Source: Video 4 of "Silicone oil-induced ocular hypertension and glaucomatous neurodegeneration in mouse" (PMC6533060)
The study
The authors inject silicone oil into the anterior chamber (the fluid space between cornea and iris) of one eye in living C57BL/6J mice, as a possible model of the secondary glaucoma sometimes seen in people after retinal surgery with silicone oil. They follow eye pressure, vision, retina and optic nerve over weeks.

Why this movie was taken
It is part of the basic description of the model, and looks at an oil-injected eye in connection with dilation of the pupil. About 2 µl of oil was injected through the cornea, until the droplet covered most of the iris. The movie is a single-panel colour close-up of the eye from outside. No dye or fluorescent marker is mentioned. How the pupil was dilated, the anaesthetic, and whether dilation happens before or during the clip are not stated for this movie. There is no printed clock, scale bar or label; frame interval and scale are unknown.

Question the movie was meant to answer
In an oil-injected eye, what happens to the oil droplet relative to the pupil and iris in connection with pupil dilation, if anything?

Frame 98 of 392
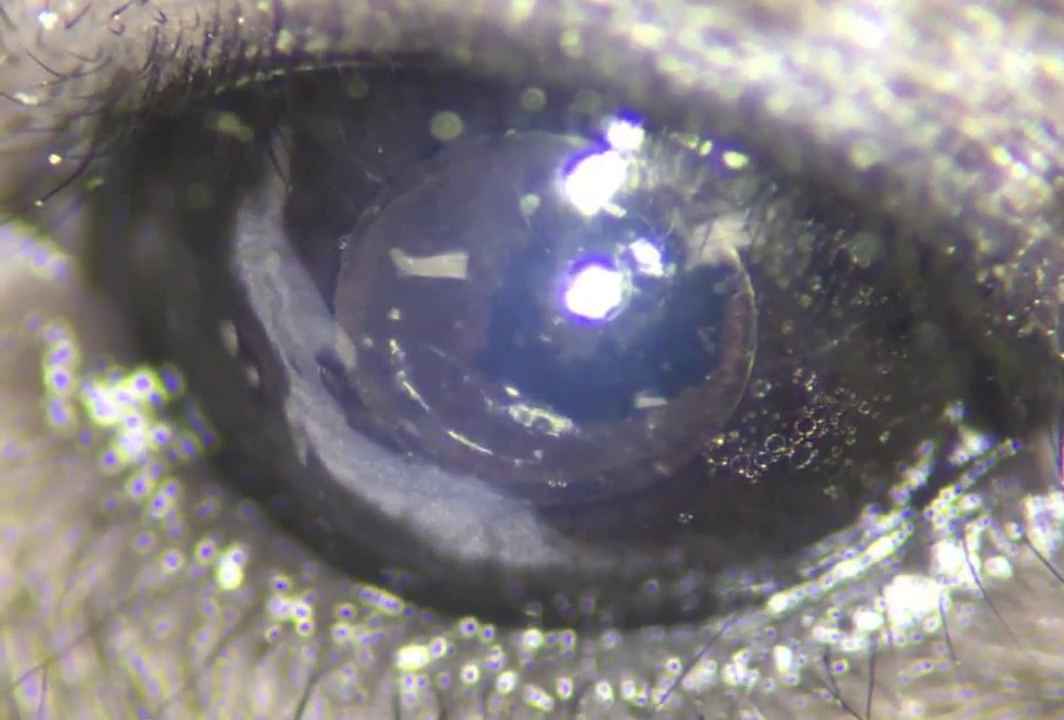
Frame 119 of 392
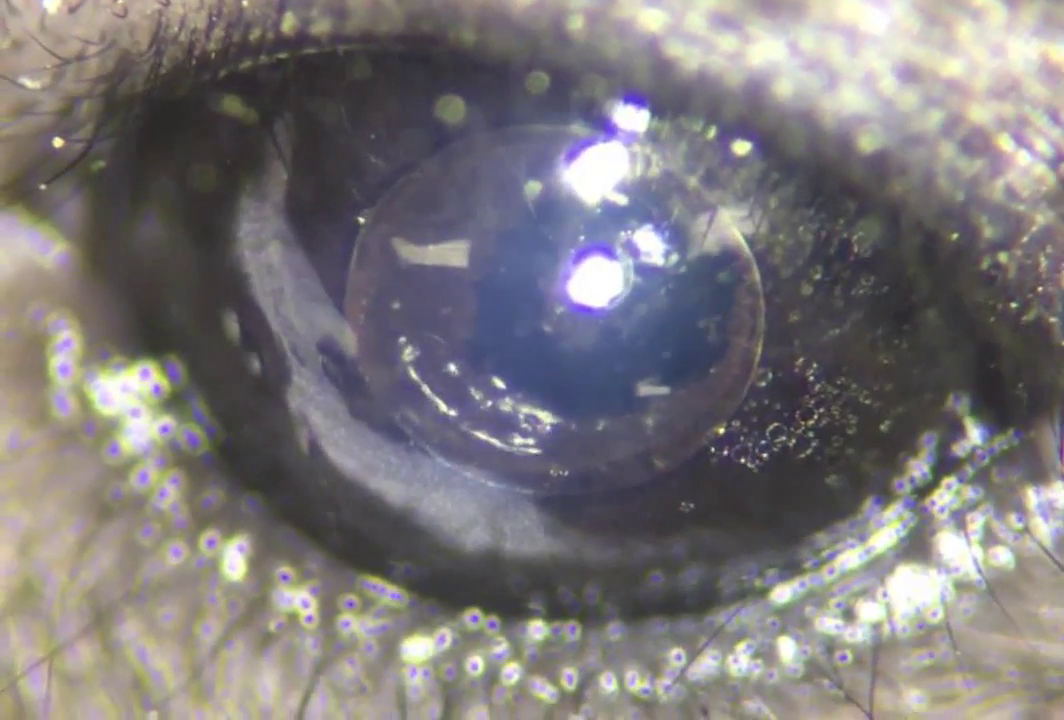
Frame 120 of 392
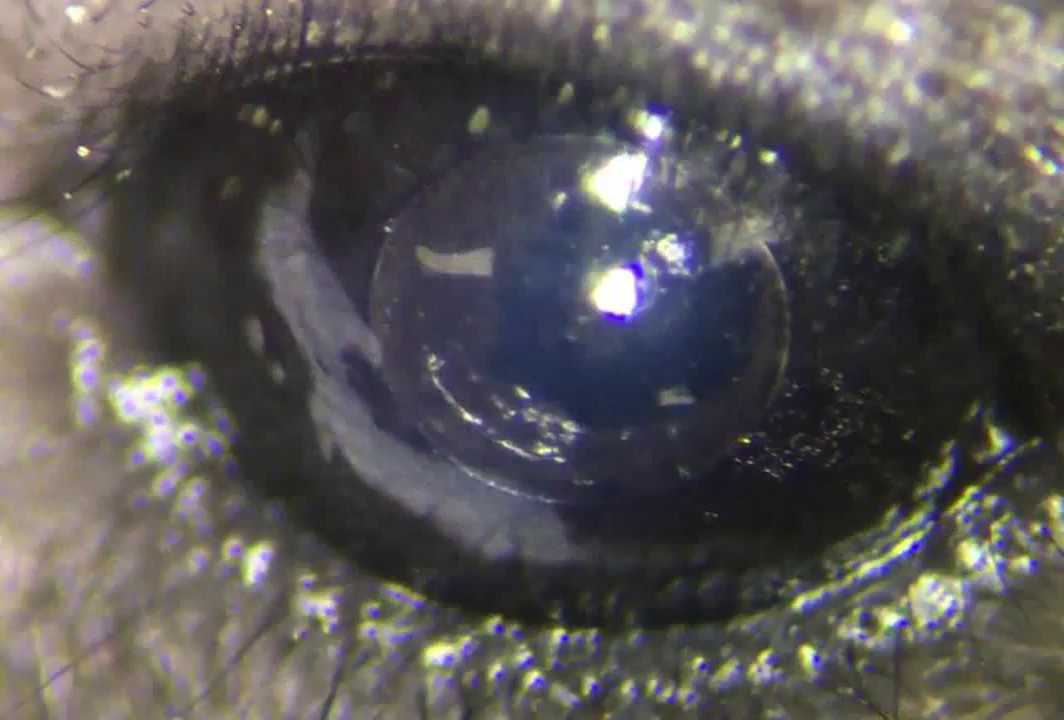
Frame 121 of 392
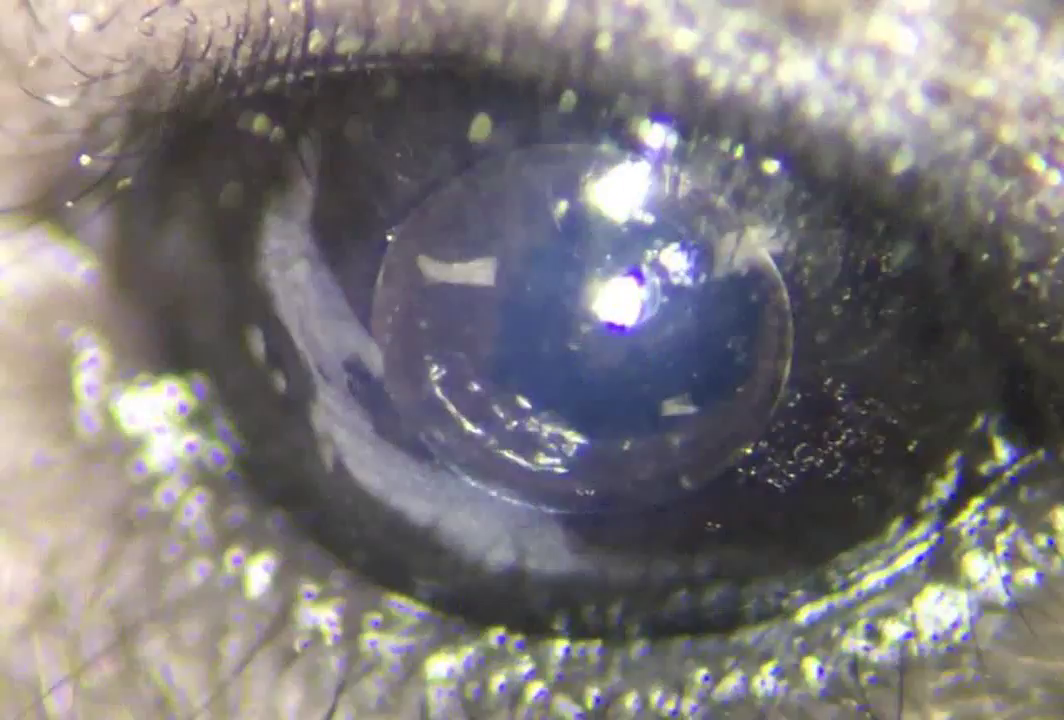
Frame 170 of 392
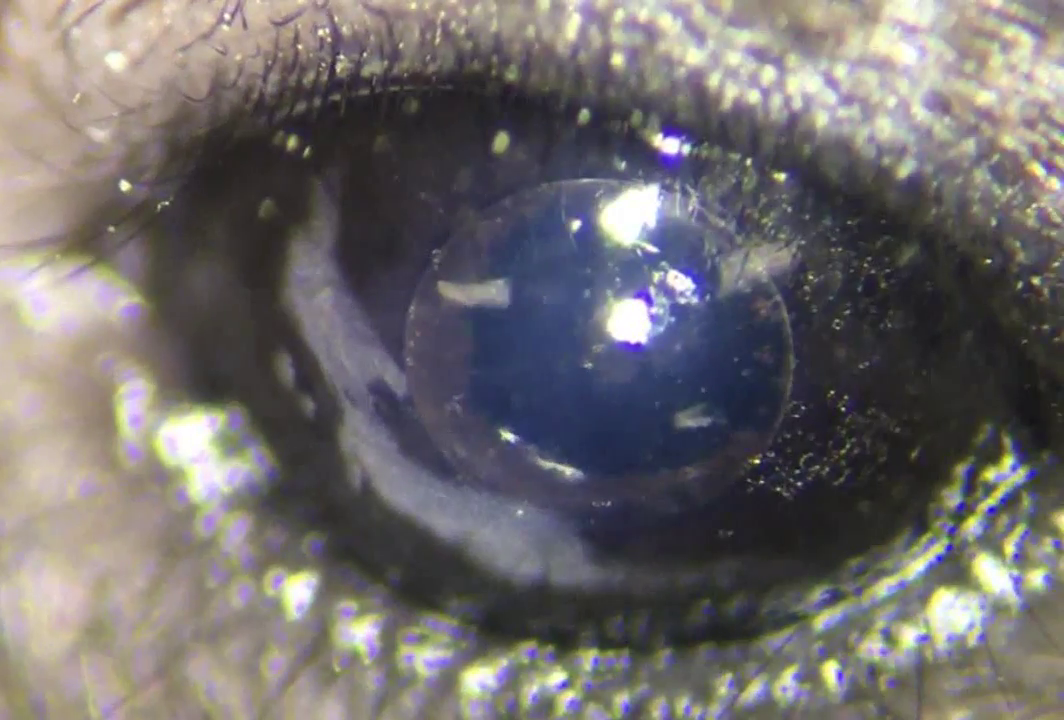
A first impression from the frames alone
The pupil dilates one side at a time: the crescent side retracts first, the opposite margin mostly after the oil edge withdraws. Seen: from about frame 79 to 219 the crescent-side margin sweeps outward, with an irregular and partly straight border around 98-123. The opposite margin stays almost fixed against the small bodies, just inside the oil edge. From about 219 that margin begins to retract while the crescent side slows. A radially driven dilator would normally retract more evenly. Inference: the oil's edge may pin or load the iris margin by wetting, capillarity or trapped pressure until contact is lost. Uneven drug entry, local iris adhesion or distortion by the oil could also explain it.

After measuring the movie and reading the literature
An off-centre mouse pupil opens lopsidedly under oil
In the one oil-injected mouse eye filmed while dilating, the pupil at first opens about three times further on one side, but the slower side was already moving before the oil edge pulled back, and why it lags was not tested.

The tests that would decide the cause could not be run: no uninjected eye is filmed dilating, no OCT follows the margin through time, and the limbus on the bubble side is hidden. What follows is one eye and one dilation.

Silicone oil on the iris plugs the pupil in this mouse model, and dilating past the droplet unplugs it. The first reader proposed that one side of the pupil opens first while the other is held by the oil edge until the oil withdraws.

I registered the movie on the pale crescent and small bubbles and followed the margin along rays, using hand-set guides. The lopsided opening is real. Between frames 60 and 160 the crescent side retracts 71 px and the bubble side 25 px; between 160 and 222, 42 and 10 px. From 222 to 300 they are closer, 35 and 24 px. The pupil centre slides about 40 px toward the crescent by frame 222, then nearly stops. Glint drift of about 12 px over the clip is too small to produce this.

The claim of an almost fixed bubble-side margin fails: 5 of 5 rays move outward in frames 79-160, and the iris strip inside the oil edge visibly thins. A sudden release is not seen either. After the edge withdraws, 2 of 5 rays speed up about 1.5-fold, 2 are unchanged and 1, crossed by bubbles, slows.

Some measurements favour the first reader. Three of 5 rays barely move before frame 50, and all 5 slow at 160-219. That pause is ambiguous: margin and oil rim coincide optically, the tracker partly follows the rim, and the camera was disturbed at 150-172. The crescent side does slow, from 0.78 to 0.30 px per frame on its clearest ray; the lower average at the end is biased by the crescent covering the margin.

My preferred reading, an inference at about 50%, is an off-centre pupil re-centring as it widens, with refraction at the rim altering the nearer margin. Stills in Fig. 1B fit this, but there the pupil looks central before injection, so the oil or the surgery may have made it eccentric. Pinning keeps about 15%.

The other four movies offer neither repeat nor control. The source paper describes only the droplet being pushed away. The nearest paper opened, from the same model, treats dilation as pressure relief; displaced pupils are a known clinical category. What remains as new is a sector-by-sector description of one eye, with its cause untested.

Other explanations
1. Refraction at the oil rim hides or shifts the nearby margin (main cause about 20%; contributor likely). For: the bubble-side margin lies close to the rim, then coincides with it; at frame 240 a dark strip lies outside an iris strip near 80-100 deg, though a similar strip at frame 150 may be shadow. Against: no large jump when the margin leaves the oil (0 deg: 117 px at f160, 120-128 at f180-219). Test missing: ray-tracing.
2. Oil edge pins or loads the margin until contact is lost (about 15%). For: 5 of 5 rays slow at 160-219, 2 of 5 speed up about 1.5-fold afterwards, asymmetry fades afterwards. Against: 5 of 5 already move before; 3 of 5 do not speed up; the crescent side is also under oil and moves fastest. Test missing: OCT of contact; droplet moved to another position.
3. Sector stiffness, wound adhesion or uneven muscle drive (about 10%). For: superotemporal incision in Methods. Against: the bubble side still retracts far. Side of the incision in this clip and the mydriatic are not known. Test missing: same sector in an uninjected eye.
4. Registration or eye rotation as main cause (about 5%). Glint drift about 12 px over the clip versus a 46 px left-right difference over 60-160 alone.

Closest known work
PMC8079709 (opened, passages) is nearest: same model; dilation until the droplet no longer covers the pupil reconnects the chambers. Same: dilation past the oil. Left as new: the sector-by-sector course in one eye.
PMC6374288 (opened, passages): displaced pupils (corectopia) after synechiae, angle closure or surgery, versus dynamic oval pupil. Same kind: displaced or uneven pupil. Differs: human, neurological, no oil.
PMC9781764 (not opened): monkey version of the model.
PMC12548765 (not opened): oil pupillary block in a patient.
PMC12289262 (not opened): eccentric pupil from uneven force in coloboma surgery.
No title or opening returned by the 7 searches describes an oil edge pinning the iris margin; this is a limited search.

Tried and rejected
Abrupt release at 219: not supported (2 of 5 rays speed up, about 1.5-fold). The step in margin position at about 160-170: set aside, since both sides step together at a focus/camera disturbance. Bubbles as iris landmarks: rejected, because the dark pupil passes beneath them; they are probably corneal. 15 deg ray: left out of the averages because bubbles interrupt the edge. Crescent-side rate after 300: unreliable because the crescent hides the margin at 165 and 180 deg. Times in seconds: no clock, so ratios and per-frame speeds only.

